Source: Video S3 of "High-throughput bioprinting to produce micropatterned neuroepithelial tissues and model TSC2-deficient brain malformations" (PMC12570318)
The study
The authors use a bioprinter to deposit small round droplets of extracellular matrix, seed human pluripotent stem cells on them, and induce neural differentiation with dual SMAD inhibitors in medium containing Matrigel, giving micropatterned scaffolded neuroepithelial tissues (scNETs) in 6 days. They ask whether the tissues can model early brain development and disease. TSC2, the gene mutated in tuberous sclerosis, normally restrains mTORC1 signalling.

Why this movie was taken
To follow development of scNETs made from TSC2 knockout (TSC2−/−) cells; a separate movie shows wild type. Left panel: H1 embryonic stem cell line; right panel: 168 induced pluripotent stem cell line. Both are TSC2−/−; no wild-type or drug-treated tissue is shown. Label-free greyscale images, with no fluorescent marker; time-lapses were taken on an Incucyte live-cell system. The printed clock runs from 01d00h00m to 06d00h06m; day 0 in the paper is the start of neural induction, and the clock probably counts from there (not stated). Frame interval not stated. Scale bar 200 µm.

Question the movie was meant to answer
How do the size, outline and internal structure of TSC2−/− tissues change over time, in each cell line?

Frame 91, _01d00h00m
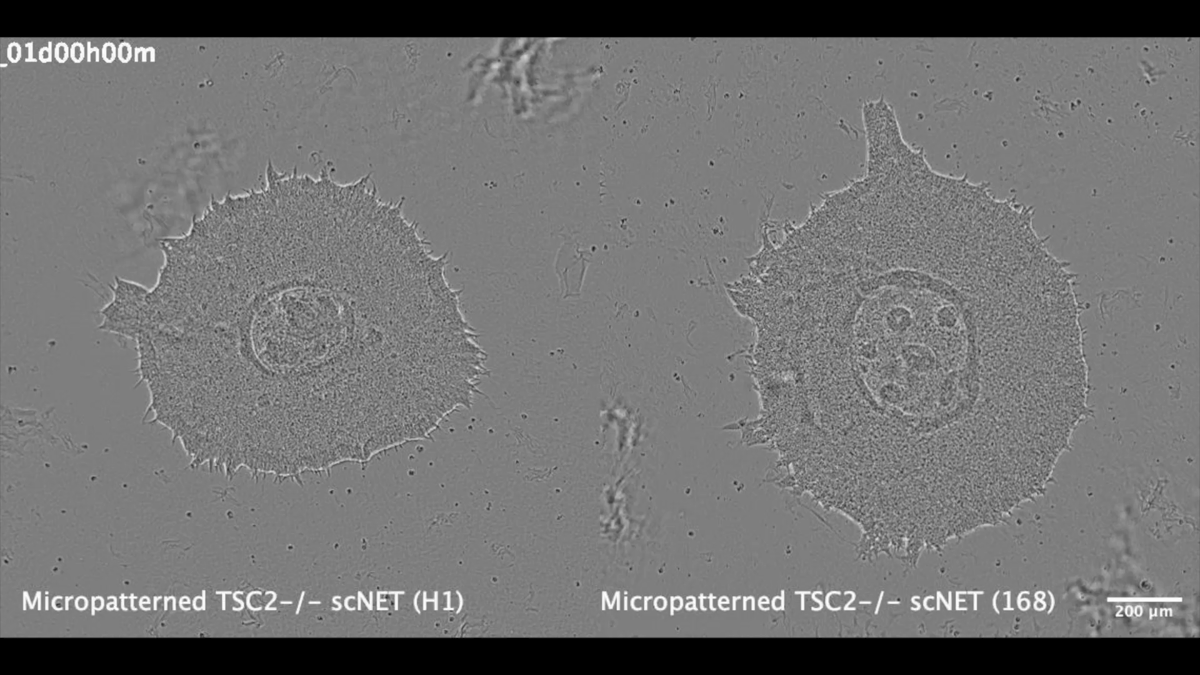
Each tissue is a colony of TSC2−/− pluripotent stem cells attached to a printed matrix spot, about one day into dual SMAD inhibition. Blocking BMP and TGF-β/Activin/Nodal signalling steers such cells toward neuroectoderm, and Matrigel supplies basement-membrane proteins such as laminin that help an epithelium polarise, fold and enclose a lumen. TSC2 normally inactivates Rheb and so restrains mTORC1 (PMC7804450); without it, growth signalling should run high, though no mTORC1 readout is shown and no wild type lies beside these tissues.

At present both lines form continuous, finely granular sheets of tightly packed cells, roughly 1 mm across in H1 and 1 by 1.25 mm in 168. Their edge cells grip the substrate through many short spikes, probably adhesive protrusions or retraction fibres under tension, and each sheet sends out a broader tongue, longest in 168. A ring encloses the centre, about 300 µm wide in H1 and 350 by 430 µm in 168. In the study's separate wild-type movie, such a ring appears just inside the edge within hours of induction and travels inward as the sheet becomes multilayered. The ring here is therefore probably the inner rim of a thickened or overlying layer, and the centre is tissue it has not yet covered. The small rounded structures inside the 168 ring may be cell clusters or early cavities; I cannot call them lumens.

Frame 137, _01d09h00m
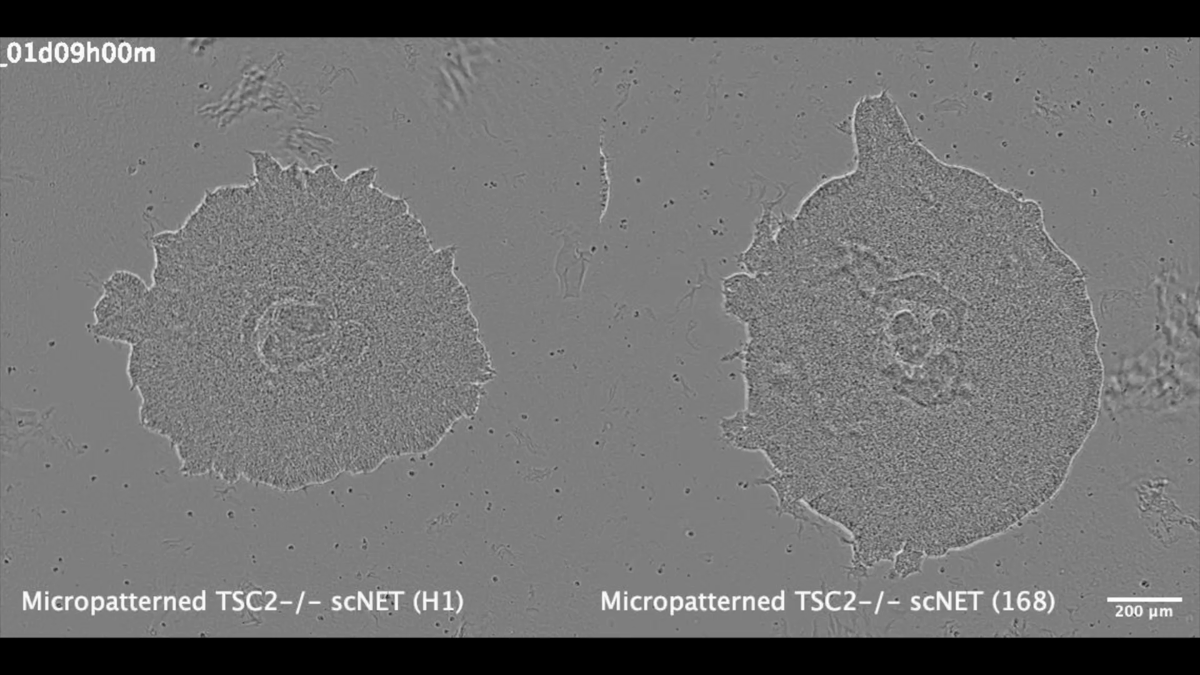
Both tissues are closing in their centres while their outer margins still creep outward. In 168, the inner rim shrinks from roughly 300 to 200 µm across, mostly within the first four to six hours. Its several rounded structures give way to two close together, perhaps through fusion or as others are covered. In H1, the ring narrows more modestly, by about a sixth, and its boundary softens into the surrounding sheet. This continues the inward travel of the ring seen during the first day in the wild-type movie, so the upper layer is probably still advancing over the centre.

In other micropatterned colonies, the epithelium folds from the periphery toward the centre (PMC7927627), and embedding in Matrigel makes it fold into cysts with single lumens (PMC12330715). A similar closure is my leading guess, although cells filling or thickening a thinner centre could look the same.

At the margins, many fine spikes are replaced by broader lobes and smooth arcs, while the edges advance at about 4–5 µm per hour where they move fastest, widening each sheet by 5–6%. Edge cells have probably filled the gaps between adhesions and become more tightly coupled. Growth may contribute, but a flat view cannot separate it from spreading.

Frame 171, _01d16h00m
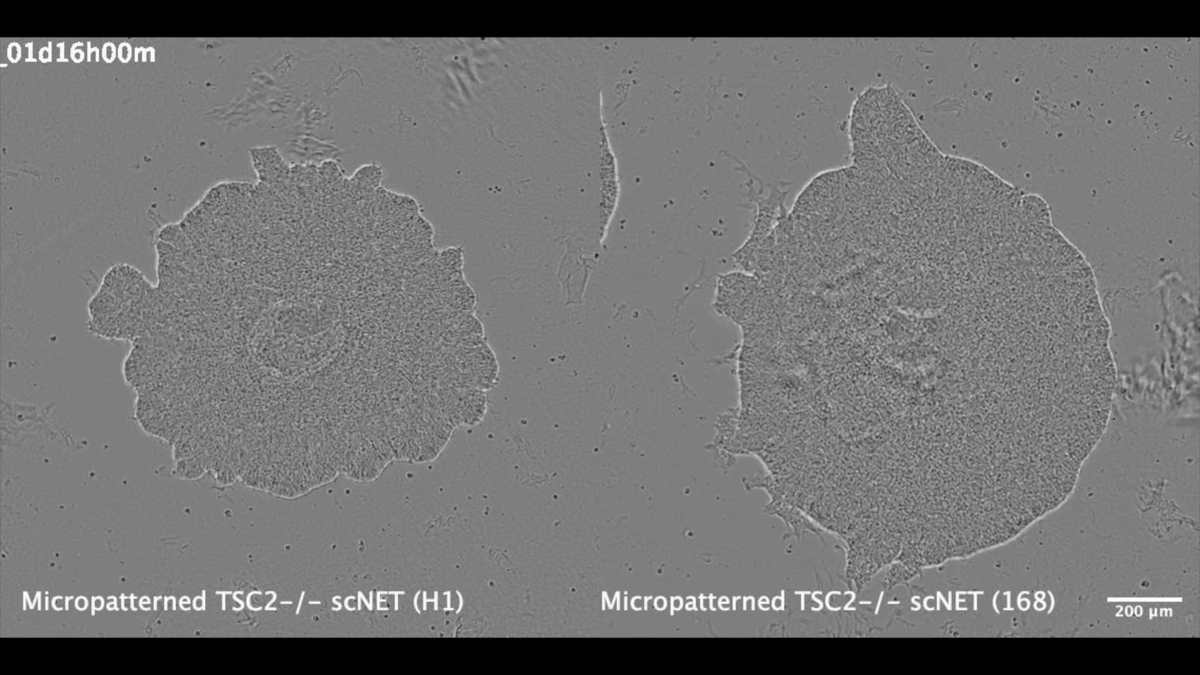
The central compartment of 168 fades while H1 keeps its own. In 168, the enclosing boundary and paired rounded structures stay clear until about 01d11h, then dim within two to three hours, leaving a double arc and a facing jagged line about 150 µm apart in continuous granular tissue. Cells have probably covered most of the centre, putting the rim beneath or out of the plane of focus; collapsed cavities could look similar, so a sealed lumen is unproven. The H1 ring stays roughly 200–260 µm wide, so its inward movement has nearly stopped.

Both margins keep advancing, widening the tissues by about 3–5%. In H1, pointed edges become rounded, multicellular lobes separated by clefts, as expected if crowded, cohesive cells push outward between places where the edge lags or stays anchored. In 168, long smooth arcs suggest shared edge tension, though spiky protrusions persist along one flank. Proliferation probably supplies cells for this expansion, but divisions cannot be resolved here.

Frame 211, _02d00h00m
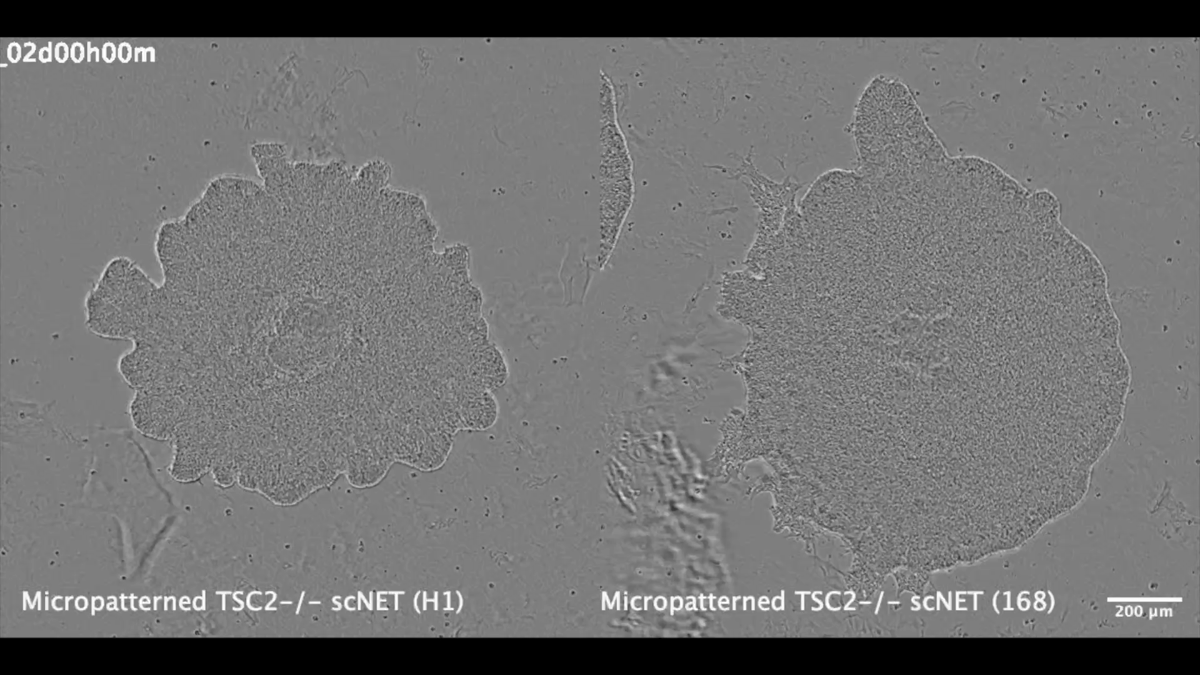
The 168 tissue is interrupted by a brief contraction, while H1 keeps its slow spread. Between 01d22h and 01d23h, the 168 outer margin draws in by about 16 µm along its length, and the neighbouring colony's edge pulls back by a similar amount. By 02d00h roughly two-thirds is regained, leaving only a small net advance over the interval. This movement is partly hidden because the field itself shifts by about 20 µm in that hour, when the floating debris also changes. The plate was therefore probably handled, perhaps for a medium change, and the cells responded by tightening their actomyosin and then re-extending.

In H1, with no clear pulling-in, the marginal lobes bulge further and the clefts between them sharpen, most clearly along the flank opposite the large tongue. Cohesive groups of cells advance together while the edge between them lags, held perhaps by local adhesion or contractile tension. Crowding from proliferation, which TSC2 loss may favour, could add outward pressure, but neither divisions nor mTORC1 activity is visible. The H1 central ring persists at roughly 220–250 µm, neither sealed nor clearly enlarged.

In 168, the central arcs and rough patches repeatedly fade and reappear in an area about 150 µm wide, so a shallow or covered compartment remains, with focus affecting its visibility. One flank stays spiky while the opposite margin remains an arc.

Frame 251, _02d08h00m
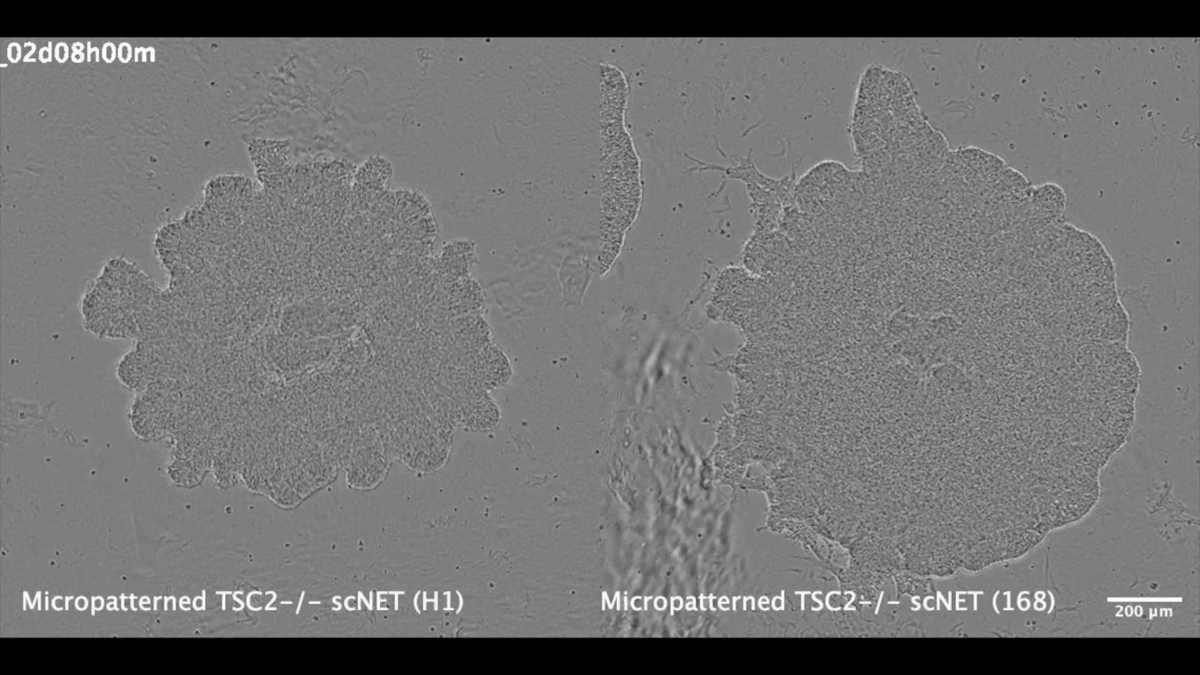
The 168 tissue re-spreads after its brief contraction and takes on the lobed margin already seen in H1. Its edge advances about 16 µm in the first two hours, then only about 11 µm over the next six. Meanwhile its long, smooth outline divides into broad, shallow lobes separated by small notches. Some groups of edge cells probably re-extended faster than their neighbours, but outward pressure and uneven edge contraction or adhesion could give the same outline. Along the spiky flank, cells partly fill a bare pocket beneath a bridging strand, narrowing it to a slit, so local spreading continues there.

In H1, the clefts deepen slightly and the central ring changes from nearly round to a broader, flattened shape about 270 µm wide, bounded by strong, uneven arcs. Cells around it may be folding or piling up, though focus affects the contrast; it is reorganising rather than closing. In 168, the faint paired central arcs persist, which supports a lasting, partly covered compartment.

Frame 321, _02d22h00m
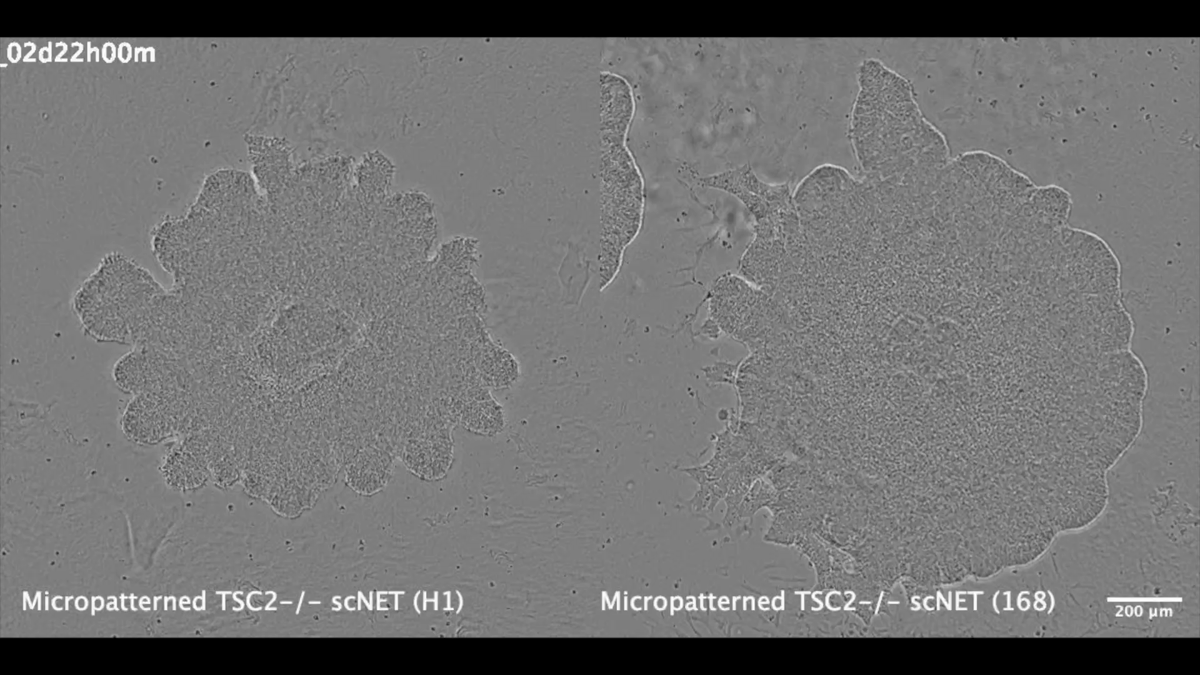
The 168 margin separates into two states: a compact epithelial edge and, along the spiky flank, a fringe of thinly spread cells. On the opposite side, lobes bulge further and their notches sharpen beneath a brighter rim. This suggests the edge is thickening and rounding as cells crowd, though focus could add to the contrast. Along the spiky flank, part of the edge tightens into a smooth arc, leaving flattened, pointed cells outside it, while a broader protrusive fringe spreads lower down. Stronger cohesion and contractility may be drawing the main tissue together while less cohesive cells keep crawling; their identity is unknown. Out-of-focus material hid much of this fringe until about 02d19h, so its onset cannot be timed.

In H1, marginal lobes become more petal-like as the tissue widens by about 3%. The central ring regains a rounder outline, still roughly 270 µm wide, so its earlier flattening was temporary. The paired arcs in 168 remain faint; neither centre shows clear closure.

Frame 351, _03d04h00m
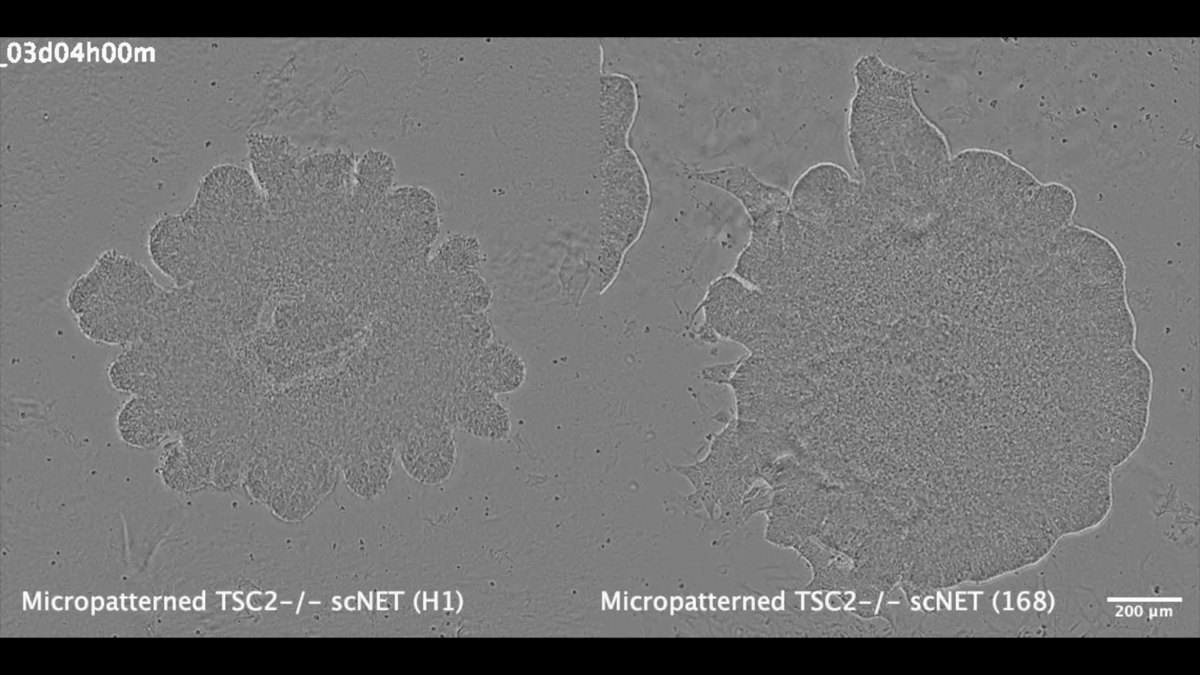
The 168 sheet begins to show relief away from its centre, suggesting that crowded tissue is thickening or buckling locally. A rough patch appears near the base of the large tongue between about 03d00h and 03d01h and persists with changing shape, while irregular streaks strengthen inside the spiky flank. Growth or contraction against an anchored margin could cause this, but overlying material is an alternative. The paired central arcs remain visible until at least 03d02h, then become hard to trace; their earlier reappearances caution against calling this closure.

Along the spiky flank, a thin multicellular sheet remains stretched to a point between concave edges, as expected when tension pulls tissue between anchors. Elsewhere both margins bulge slightly further, widening H1 by about 3% and 168 by less.

The H1 ring alternates between rounder and flatter outlines within hours, ending nearly 300 µm wide. Its boundary is therefore changeable, or sensitive to focus, but the compartment has not closed.

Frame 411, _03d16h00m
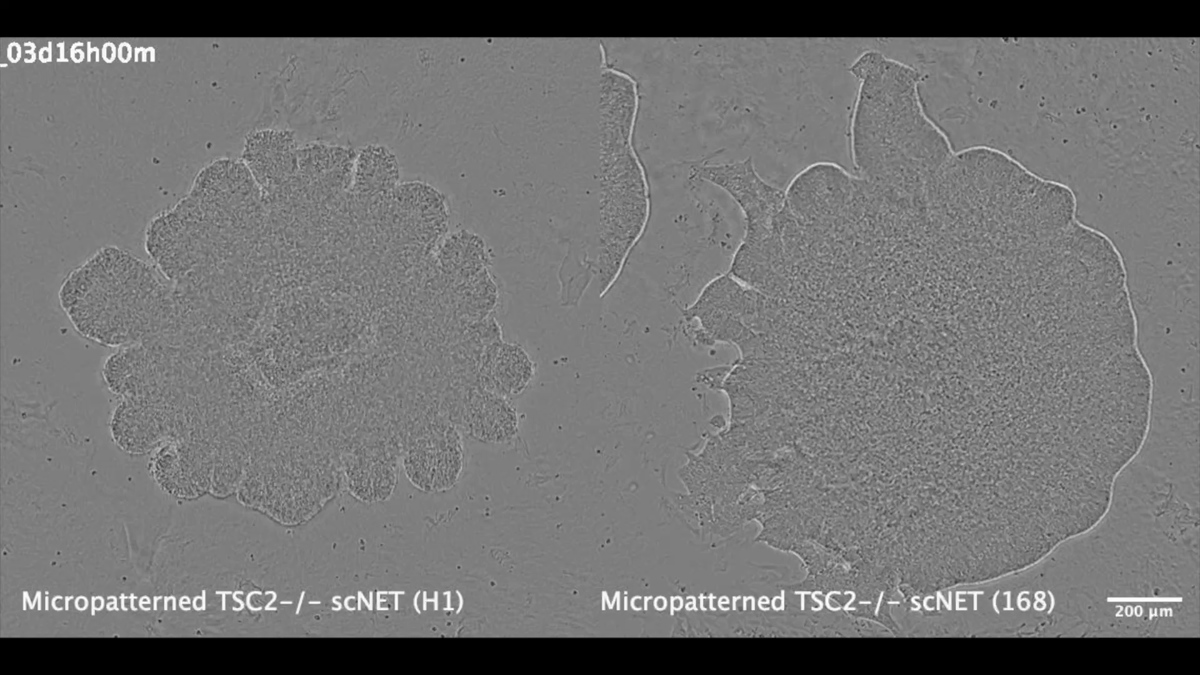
The two lines now diverge at their margins: H1 keeps pushing its lobes outward, while the outer edge of 168 stalls and begins to smooth. In H1, the large tongue rounds up and swells, losing its ragged tip and crowding the cleft beside it as the tissue widens by about 3%. Cohesion probably shapes the lobe while growth or spreading enlarges it. The 168 tissue barely widens; its notches become shallower, most clearly late in the interval beside the tongue, beneath a continuous rim. Stronger tension along the edge could do this, as could neighbouring lobes filling the notches. The spiky flank keeps its thin fringe and concave bridges.

The relief in 168 fades. Its streaks come and go until about 03d10h, then weaken, and the patch near the tongue's base is hard to find by 03d16h, so my suggestion of lasting thickening or buckling is weakened. The H1 compartment stays roughly 300 µm wide with a fainter, patchier boundary; given its earlier fluctuations, that is not evidence of closure.

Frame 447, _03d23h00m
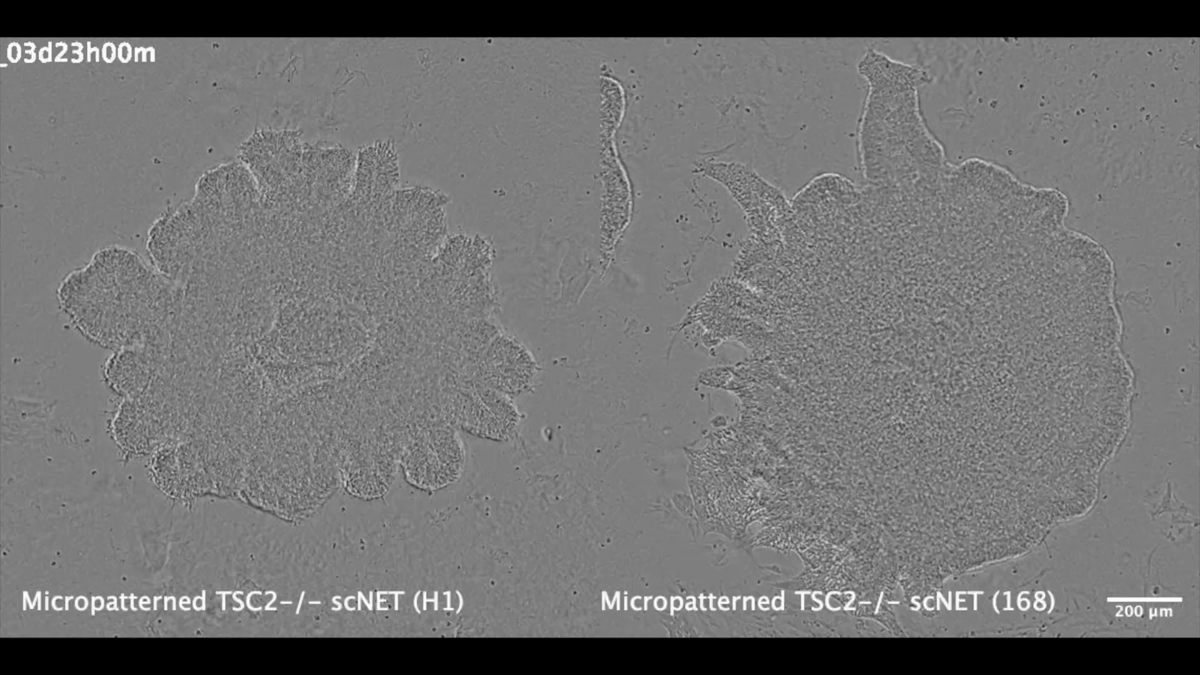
The 168 tissue abruptly changes from stalled spreading to contraction, mostly between 03d22h and 03d23h, while H1 shows only a slight loss of edge cohesion. In 168, the margin draws in by about 35 µm on average and nearly 50 µm at its widest side, the large tongue narrows, and the bright rim dims and becomes scalloped. Background particles stay in place, so this is tissue movement. Along the spiky flank, the pointed sheet narrows into a coarser, granular wedge with its tip still anchored. Cells are probably pulling on one another through actomyosin while shortening or rounding against their adhesions.

H1 pulls in by only about 10 µm, but its smooth lobes fray into fine points, as expected if edge cells shrink back and leave retraction fibres, and its central ring sharpens again at roughly 300 µm.

The colony beside 168 retracts too, so a shared trigger is more likely than a programmed folding step. The smaller draw-in at 01d23h was also shared with that colony and came at almost the same hour of the day, which fits plate handling such as a medium change, though none is shown. Without a wild type alongside, this cannot be attributed to TSC2 loss.

